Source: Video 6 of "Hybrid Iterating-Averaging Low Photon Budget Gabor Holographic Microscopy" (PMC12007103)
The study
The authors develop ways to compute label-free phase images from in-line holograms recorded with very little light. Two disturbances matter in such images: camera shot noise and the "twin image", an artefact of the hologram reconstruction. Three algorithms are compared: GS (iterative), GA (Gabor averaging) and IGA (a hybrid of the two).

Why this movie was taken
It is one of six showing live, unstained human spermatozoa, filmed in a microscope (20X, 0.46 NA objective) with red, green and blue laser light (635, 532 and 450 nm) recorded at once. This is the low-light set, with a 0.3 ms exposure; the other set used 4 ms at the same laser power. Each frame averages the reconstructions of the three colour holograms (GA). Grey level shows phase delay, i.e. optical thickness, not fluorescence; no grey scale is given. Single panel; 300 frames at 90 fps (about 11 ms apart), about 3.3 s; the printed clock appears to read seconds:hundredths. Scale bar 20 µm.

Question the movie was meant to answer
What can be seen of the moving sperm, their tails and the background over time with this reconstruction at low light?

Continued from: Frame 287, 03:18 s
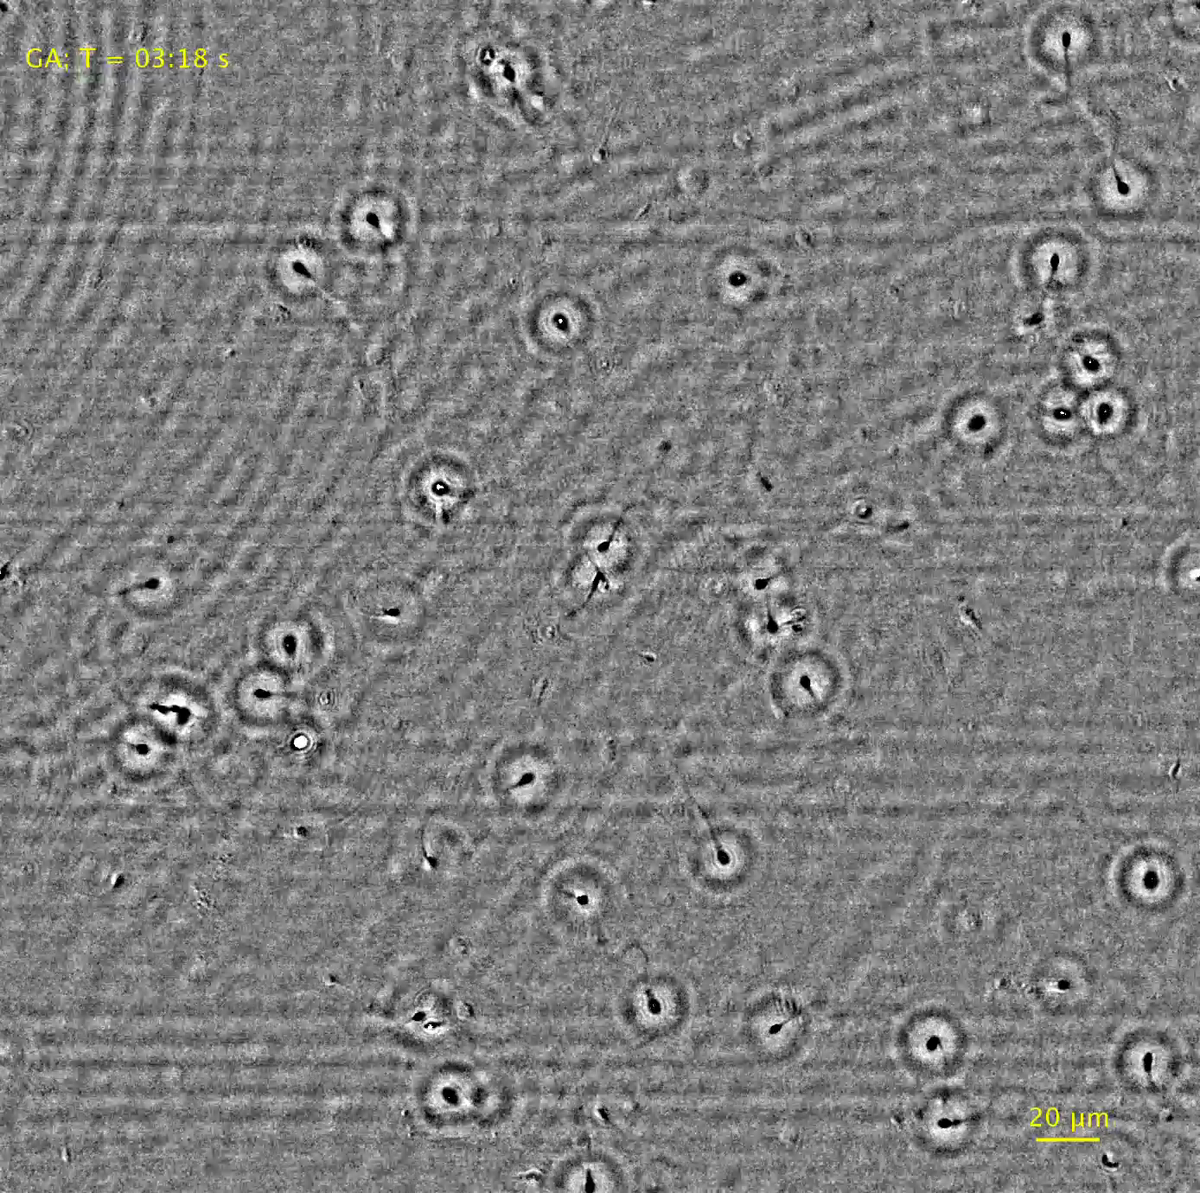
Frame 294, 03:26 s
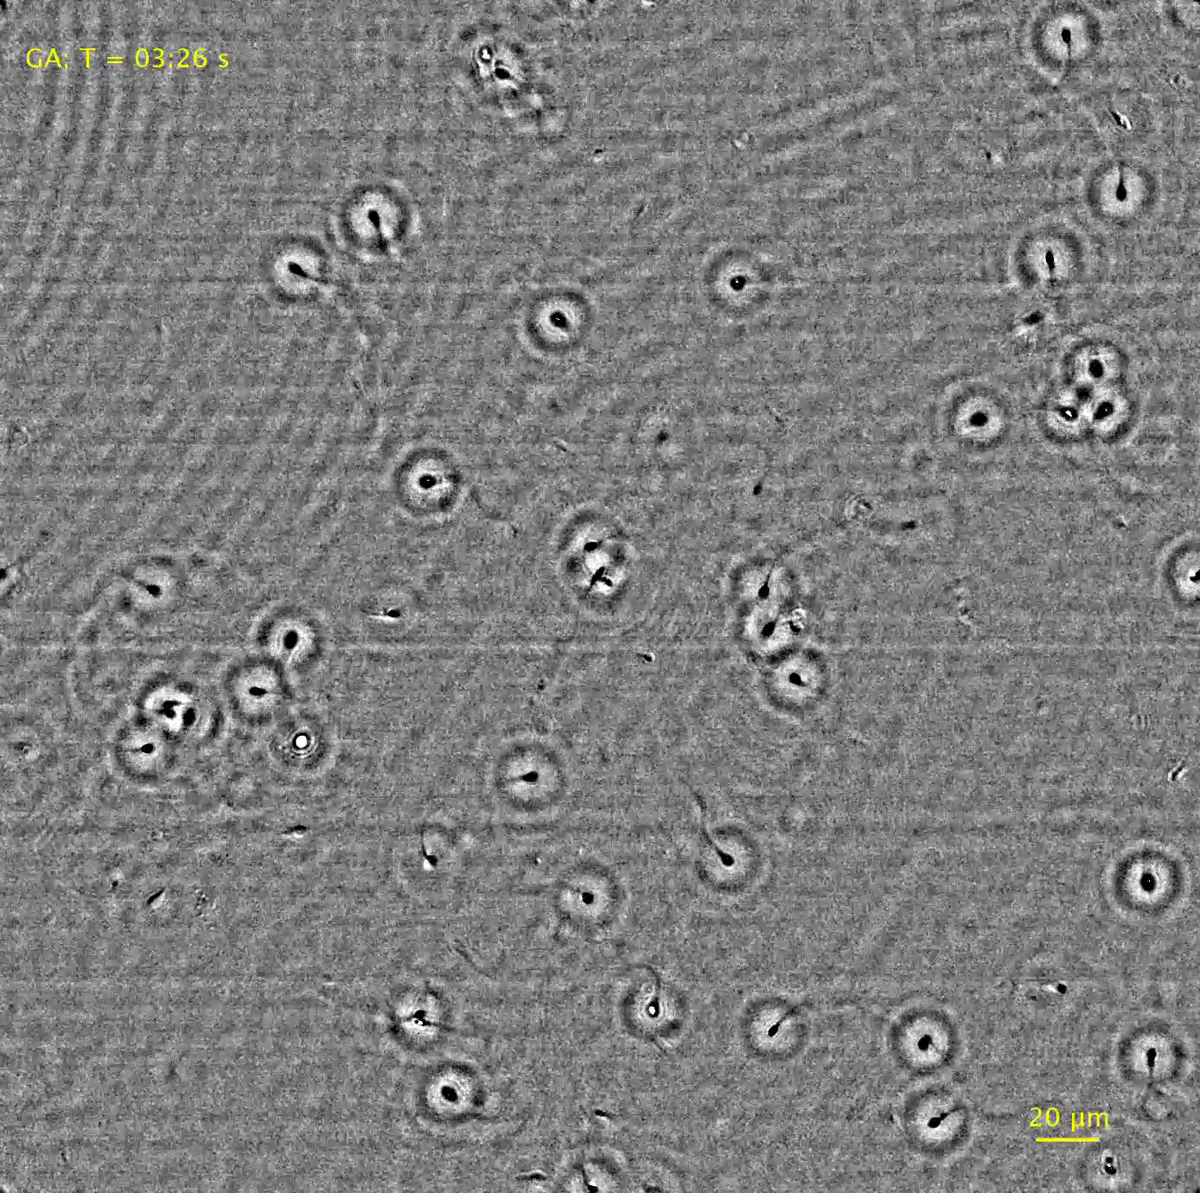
The sperm pass through about half a beat cycle in these 0.08 s, judging by heads that swung roughly 5–9 times a second earlier, so tail bending and recoil outweigh travel. The swimmer near the lower middle advances less than 2 µm while its head turns by tens of degrees and the visible tail goes from nearly straight to S-shaped, consistent with bends moving along an active flagellum.

The swimmer left of centre moves about 5 µm away from its tail. Its bright centre persists for two or three frames before largely fading, favouring brief tilt over single-frame flicker. In the central close pair, the lower cell shows a roughly 40 µm dark tail, straight at 3:22 and curved at 3:23, before it fades into noise.

The compact lower-left profile resolves into two heads about 7 µm apart, so that crowding was largely overlap, while the bright body beside it stays put. The pale trace behind the upper-left swimmer does not move with it, again as expected of a mark along its past course.

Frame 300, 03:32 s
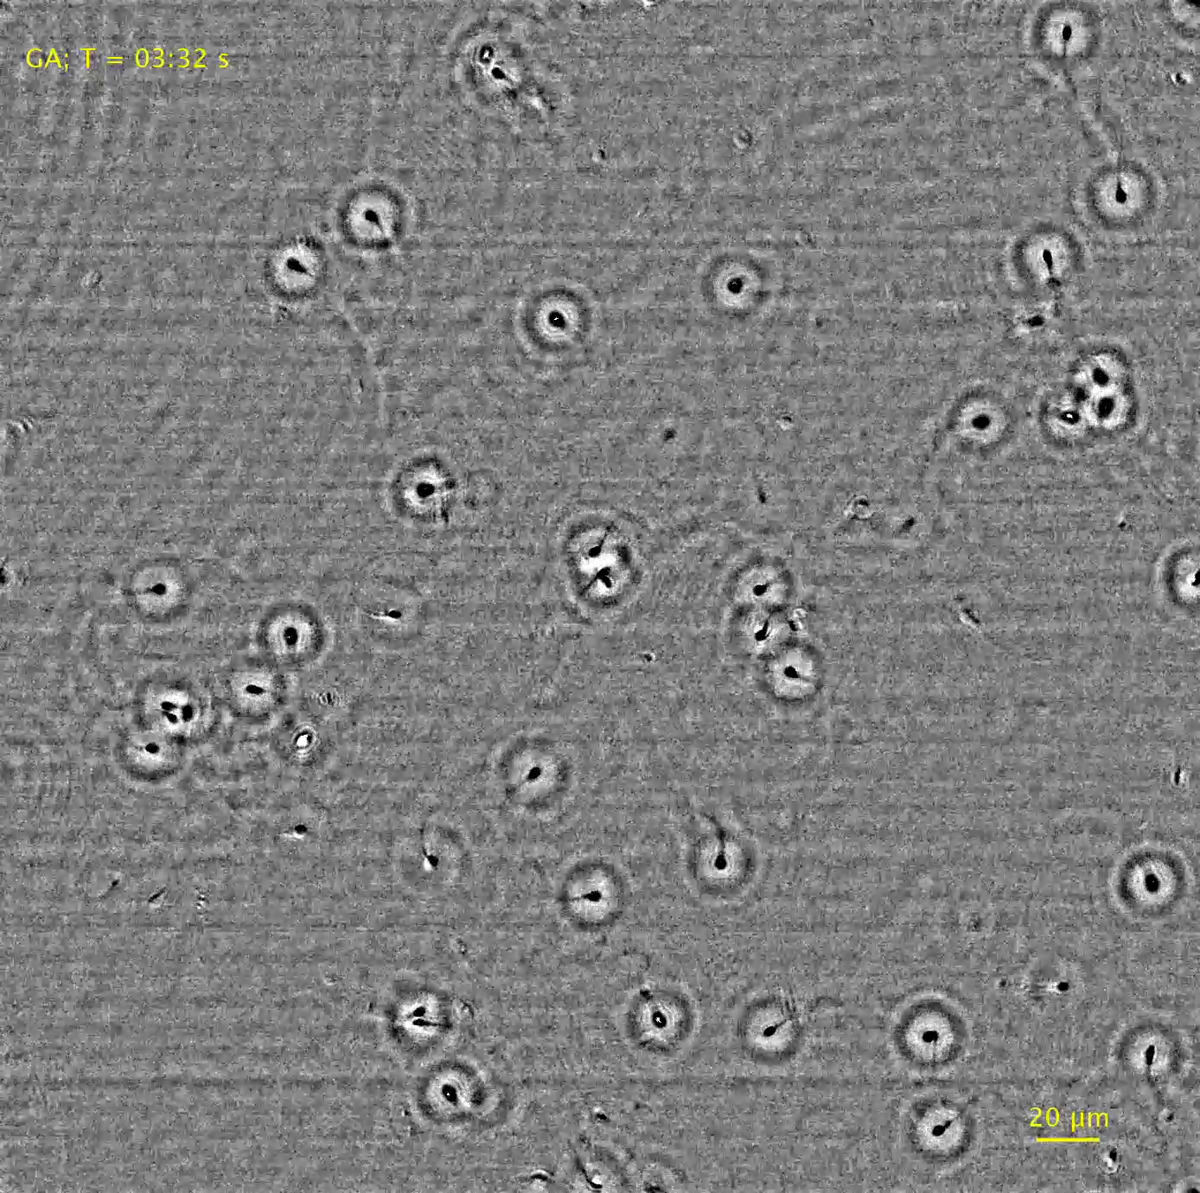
The sperm finish the recording still motile: this 0.06 s is well under one cycle of a head swing that earlier repeated about 5–9 times a second, so recoil again rivals travel. The swimmer near the lower middle moves only about 2 µm while its head and visible tail base swing through some 30–40°, and another below centre turns similarly. A bright-centred swimmer near the bottom advances about 4 µm, its bright centre shrinking.

In the central pair, the two heads lie about 9–10 µm apart, with tails trailing in opposite directions. The lower cell's long tail reappears in several frames, then fades, so noise or focus is hiding a persistent flagellum.

At upper right, two dark tails, one behind each of two heads about 50 µm apart, seem to overlap between them. The pale trace beside them was already there ahead of the lower cell at the start, so it marks that cell's course and is not a third tail. The lower-left crowd again shows three dark bodies, so at least one head was probably hidden by overlap. Beside it, the bright body becomes oval with a darker centre, again favouring tilt or depth change over swelling.

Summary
Each sperm is a self-propelled carrier: dynein-driven bends in the flagellum (known from other work) push the compact, DNA-filled head forward. From 0:00 to 3:32 most cells swam at roughly 15–30 µm/s, a few near 35, head-first where a tail was visible, with no shared heading. Many followed curved courses; one nearly closed a circle about 40 µm across. Recoil swung heads from side to side about 5–9 times a second, clearest at 1:33–2:47, where the tail bent in step. Because directions differed while some cells stayed put, bulk flow did not carry them.

Courses crossed repeatedly. A central pair overlapped near 0:43 and separated by 0:76; another pair passed below centre at about 2:30 and was some 34 µm apart by 3:00. Most overlaps that could be followed resolved, although some compact groups remain at the end. Several heads stayed anchored while their tails kept bending. I saw no clear loss or gain of motility. Many swimmers jumped 7–11 µm in one step near 1:32, a recording gap of about 0.25–0.3 s, and smaller skips, such as those at 3:00–3:06, make speeds by the clock approximate.

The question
The movie answers the question partly. Heads are clear throughout: position, heading, side-to-side swing and changing profile can be followed at 0.3 ms exposure. Tails are intermittent. The dark part near the head often shows, and 20–40 µm of tail can appear (2:08–2:47, 3:22), but the distal flagellum usually sinks into noise. Head swing can be timed, but complete waveforms cannot be followed, and head swing need not equal beat frequency (PMC6613345).

The background keeps grain, striping and interference fringes. Broad rings around heads are much weaker when the same frames are reconstructed with GS or IGA, which supports twin image; grain is slightly lower in GA than IGA and clearly lower than in GS. At 4 ms the grain is about half and whole tails are common. Long pale traces, such as the one at upper left, lie along swimmers' courses before and after they pass. They are probably left by subtracting a time-averaged background and should not be read as tails.

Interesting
1. Anchored cells keep beating. A small cell left of centre holds its head still while its tail alternates between straight and hooked, about 5–6 times a second at 1:32–2:21, close to its free neighbour's head swing of about 6 a second. Its axoneme is therefore probably active and its head stuck to glass. Fairly sure of the movement, less of the cause. Test: focus through the depth and compare non-adhesive coatings.

2. Swimmers curve in both senses. Several turned through about 200–290° over the recording, some clockwise and others anticlockwise. An asymmetric beat gives circular paths (PMC8249298); two opposite glass walls could give the two senses, which is a guess. Sure of the curves. Test: track each cell's depth.

3. Heads gain bright centres reversibly, mostly for 0.02–0.05 s and sometimes beyond 0.1 s. Human sperm roll about 8 times a second (PMC8249298), so rolling or tilting could explain the short ones, though phase wrapping or focus may contribute. Moderately sure. Test: track head orientation in three dimensions and refocus each hologram.

